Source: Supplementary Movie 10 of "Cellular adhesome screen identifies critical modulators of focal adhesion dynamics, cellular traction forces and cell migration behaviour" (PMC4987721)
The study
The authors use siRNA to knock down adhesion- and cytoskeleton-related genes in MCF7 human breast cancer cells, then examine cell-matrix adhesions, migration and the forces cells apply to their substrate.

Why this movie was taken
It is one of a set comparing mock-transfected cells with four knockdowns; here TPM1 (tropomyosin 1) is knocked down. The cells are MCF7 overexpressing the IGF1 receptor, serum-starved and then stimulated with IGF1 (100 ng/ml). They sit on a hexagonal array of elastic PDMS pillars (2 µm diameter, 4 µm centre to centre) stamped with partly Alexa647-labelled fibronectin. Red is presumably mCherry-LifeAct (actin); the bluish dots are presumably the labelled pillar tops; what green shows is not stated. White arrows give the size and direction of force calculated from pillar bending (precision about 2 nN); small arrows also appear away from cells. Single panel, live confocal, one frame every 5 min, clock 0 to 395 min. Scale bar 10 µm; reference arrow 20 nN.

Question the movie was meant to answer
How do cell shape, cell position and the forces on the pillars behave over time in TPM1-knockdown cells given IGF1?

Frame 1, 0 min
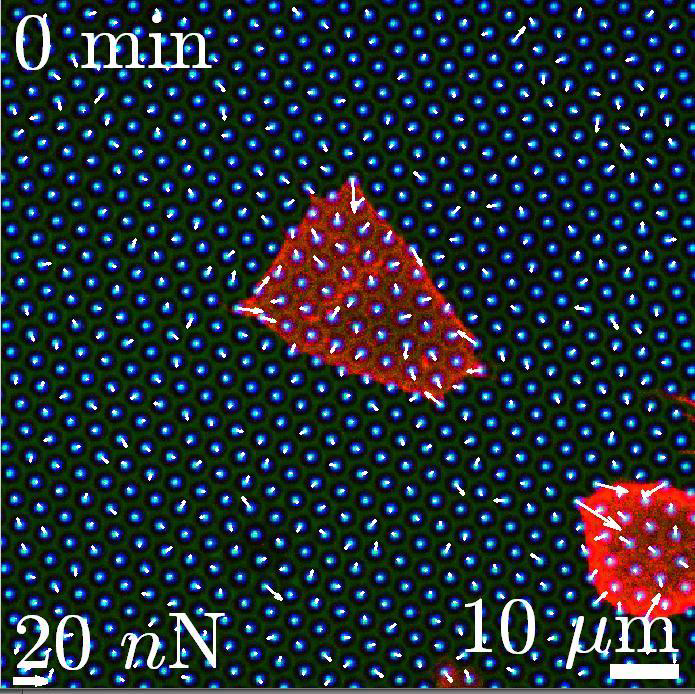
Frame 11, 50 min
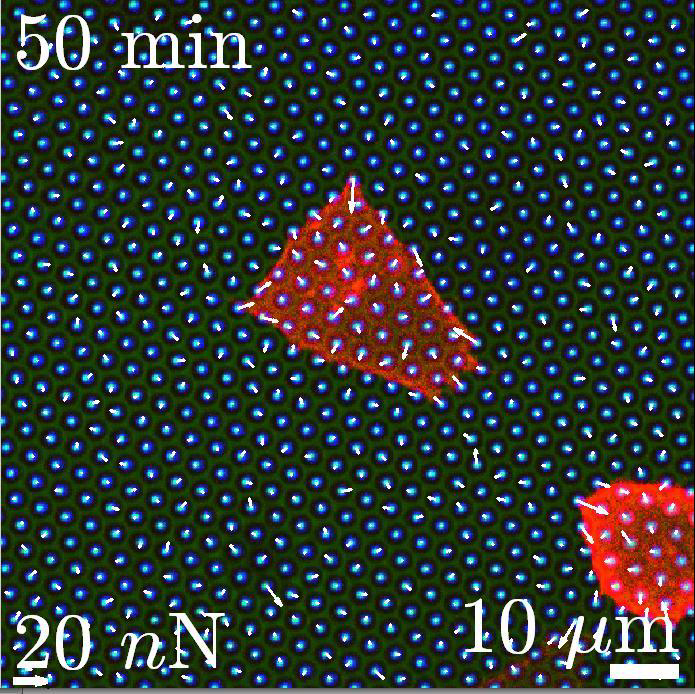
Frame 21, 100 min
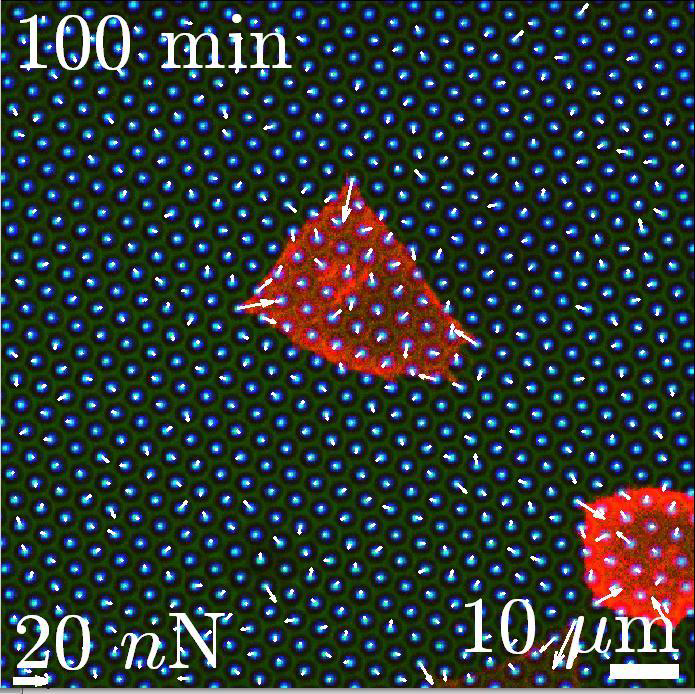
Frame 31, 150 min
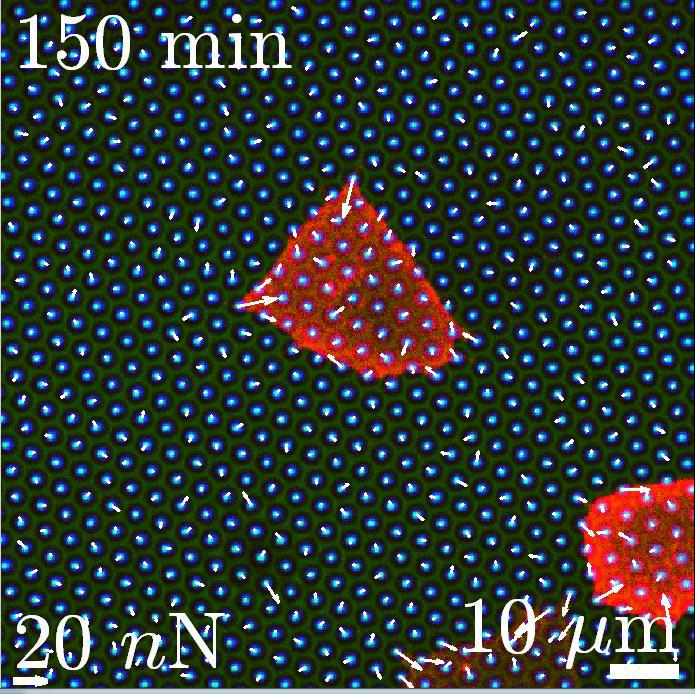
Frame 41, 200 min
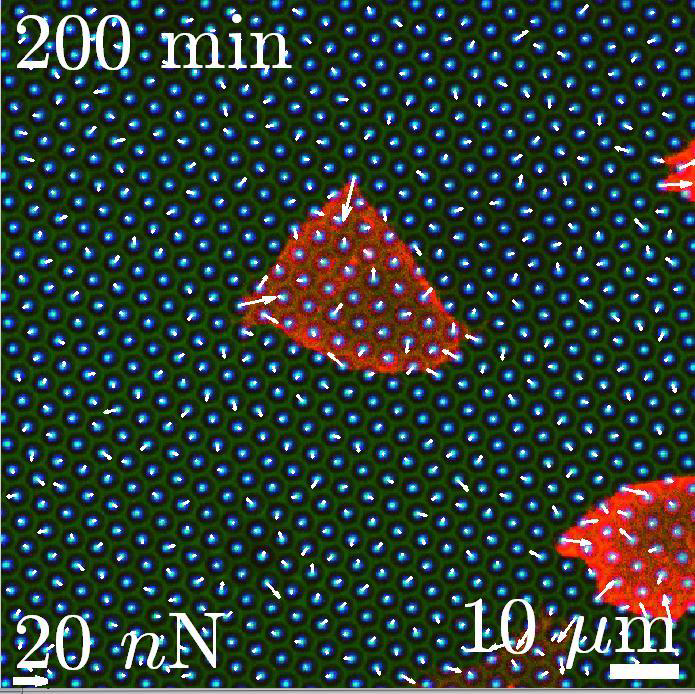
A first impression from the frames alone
The faint cell's tip seems to cycle roughly every 35-55 min and ratchet outward. In the sampled frames a compact, actin-rich lobe appears at this tip near 0, 55, 90, 135, 190, 210, 245, 290, 335 and 375 min. Between these times the tip is dimmer, drawn back, or spread and pulling on pillars. Most gaps are about 35-55 min, with one of about 20 min. Successive lobes also tend to sit further left, by very roughly 10 µm over the movie, so this may be the most advancing edge in a field otherwise judged non-migratory. A protrude, load, release loop is a plausible inference: adhesions mature, pull, detach, and the edge restarts. The notes record single episodes but not a rhythm. Sheet sampling is irregular and most of the cell is out of view, so the period is uncertain.

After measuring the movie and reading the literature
Cell tip repeatedly sprouts, retracts and creeps outward
In one cell only partly in view, a tropomyosin-depleted cancer cell threw out and pulled back 15 actin-rich lobes at its tip at irregular gaps of typically 20-25 minutes while the tip crept outward; the reported 35-55 minute rhythm came from seeing only half of the frames.

The claimed rhythm failed its tests. The first reader saw lobes every 35-55 min at the tip of a faint cell at the lower border of the TPM1-knockdown movie. Read from all 80 frames there are 15 lobes with a median gap of 20 min and a mean of 23; only 7 of the 15 fell in the frames that reader was shown. Nor is the faster recurrence a proven clock: about one random series in ten has as sharp a spectral peak. Some measures lean the other way: gaps are more even than in shuffles (p=0.019) and one edge autocorrelation is significant over the whole film but not in its middle part. Simulations show that a loosely timed clock would often be missed, so it stays open.

What is seen is solid but ordinary. Lobes rich in actin appear and vanish within about 5-15 min, coinciding with outward extension (r=0.64). The tip also gains ground. It moved about 7-9 µm left while the pillar image drifted less than 1 µm, rightward and up. Measured at fixed rows of the pillar lattice, where the crop line cannot matter, the edge advanced in 5 of 5 rows, though the three upper rows fell back near the end. Because the cell is cut off, extension cannot be separated from a shift of the whole cell.

The protrude-load-release idea gives a mixed result. Drawn force arrows at the tip increase just after lobes (11 of 14 lobes, p=0.014). Yet directly tracked bending of the same pillars shows no link to lobes (p=0.94-0.95) or edge (p=0.41-0.78) and rises in only 7 of 14. The arrow increase may just reflect a larger tip covering more pillars. An injected coupling of 0.5 px was found in 48 of 60 trials, but 0.25 px in only 8, so a weak loop is not excluded. Five of eight tip pillars did become more bent over hours.

Nothing ties this to tropomyosin 1. One mock cell makes similar lobes in plain view, and the central TPM1 cell hardly does. Cause is untested. The paper's Figs 5, 6 and S5 show mean forces and smooth autocorrelation decays, not tip cycles. Protrusion-retraction cycles with traction are known, most closely in PMC8942371; what is left as new is one more instance, in one cropped cell.

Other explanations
1) Protrude-load-release loop (about 12%). Needs a lobe-locked rise and fall of pillar bending. Came out mixed. For: drawn-arrow pixels at the tip dip 5 min before and peak 5 min after lobes (family-wise p=0.014, rise in 11 of 14 lobes) and correlate with edge position (r=0.39/0.37 at 0/+5 min, shift p<0.001); however the lobe-brightness cross-correlation with arrow pixels is p=0.38, arrow pixels also rose at +25 min, and the count may grow because a larger tip covers more pillars. Against: directly tracked bending is unrelated to lobes (8 pillars p=0.95; 5 loaded pillars p=0.94) or edge (p=0.78; 0.41), and rises in 7 of 14 lobes. 1 of 10 single-pillar tests was significant, at -25 min, the wrong order for loading. Positive control: an injected load of 0.5 px (0.07 µm) per SD of lobe was found 48/60 times, 0.25 px only 8/60; so weak loops or pillar-to-pillar changes are not excluded, and late lobes partly below the crop were not measured.
2) True 35-55 min period (under 5%): 8 of 15 lobes fell between the sampled frames.
3) Drift, focus or display artefact (under 5%): lobes are local and survive registration.
4) Advance only from the cell moving into view (about 5%): rejected at 5 of 5 fixed rows. Upward or sideways shift of the whole cell, rather than extension at this tip, remains possible.
5) Specific to TPM1 loss (under 5%): the central TPM1 cell hardly does it (0.67 events per sector against 9.75 in one mock cell), and mock shows similar lobes.

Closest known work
Nearest, PMC8942371 (opened, passages): HT1080 cells on compliant substrate, local protrusion-retraction cycles with Rac1/RhoA activity and traction. Same: recurring edge cycles followed with traction. Left as new here: only the instance, one TPM1-siRNA MCF7-IGF1R cell on pillars, with gaps of 20-25 min at 5-min sampling.
PMC7380942 (opened, passages): MDA-MB-231 breast cancer cells, Rac1/RhoA oscillations at the front drive protrusion-retraction; whole movement cycle about 45 min on average. Differs: fast front oscillations, no pillars, no TPM1.
PMC4167701 (opened, passages): lamellipodial cycles (38 s out, 28 s back) near maturing adhesions in fibroblasts. Differs: about 20-fold faster.
PMC2581916 (opened, passages): periodic contractions with high traction in late-spreading fibroblasts. Differs: faster.
PMC1972531 (search listing only): membrane ruffling in MCF-7 variants by time-lapse.
PMC3180068 (search listing only): IGF-I induced no lamellipodia in MCF7, unlike these IGF1R-overexpressing cells.

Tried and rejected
Pillar tracking failed twice (undefined centroids), fixed in checks. Edge position as a clock: inconsistent across thresholds and windows. An early edge trace clipped at x=360 was redone. Arrow-pixel counting disagrees with pillar tracking; both are reported. Lobe brightness against body brightness gave p=0.011 with r=-0.39 at +20 min: unexplained, not pursued, one of several uncorrected tests. Lobe against an empty control region: p=0.29, as expected. Radial counts in other movies have segmentation faults, so no period is drawn from them. Searches for tropomyosin loss with protrusion cycling, and for such cycles on pillars, found no direct match.

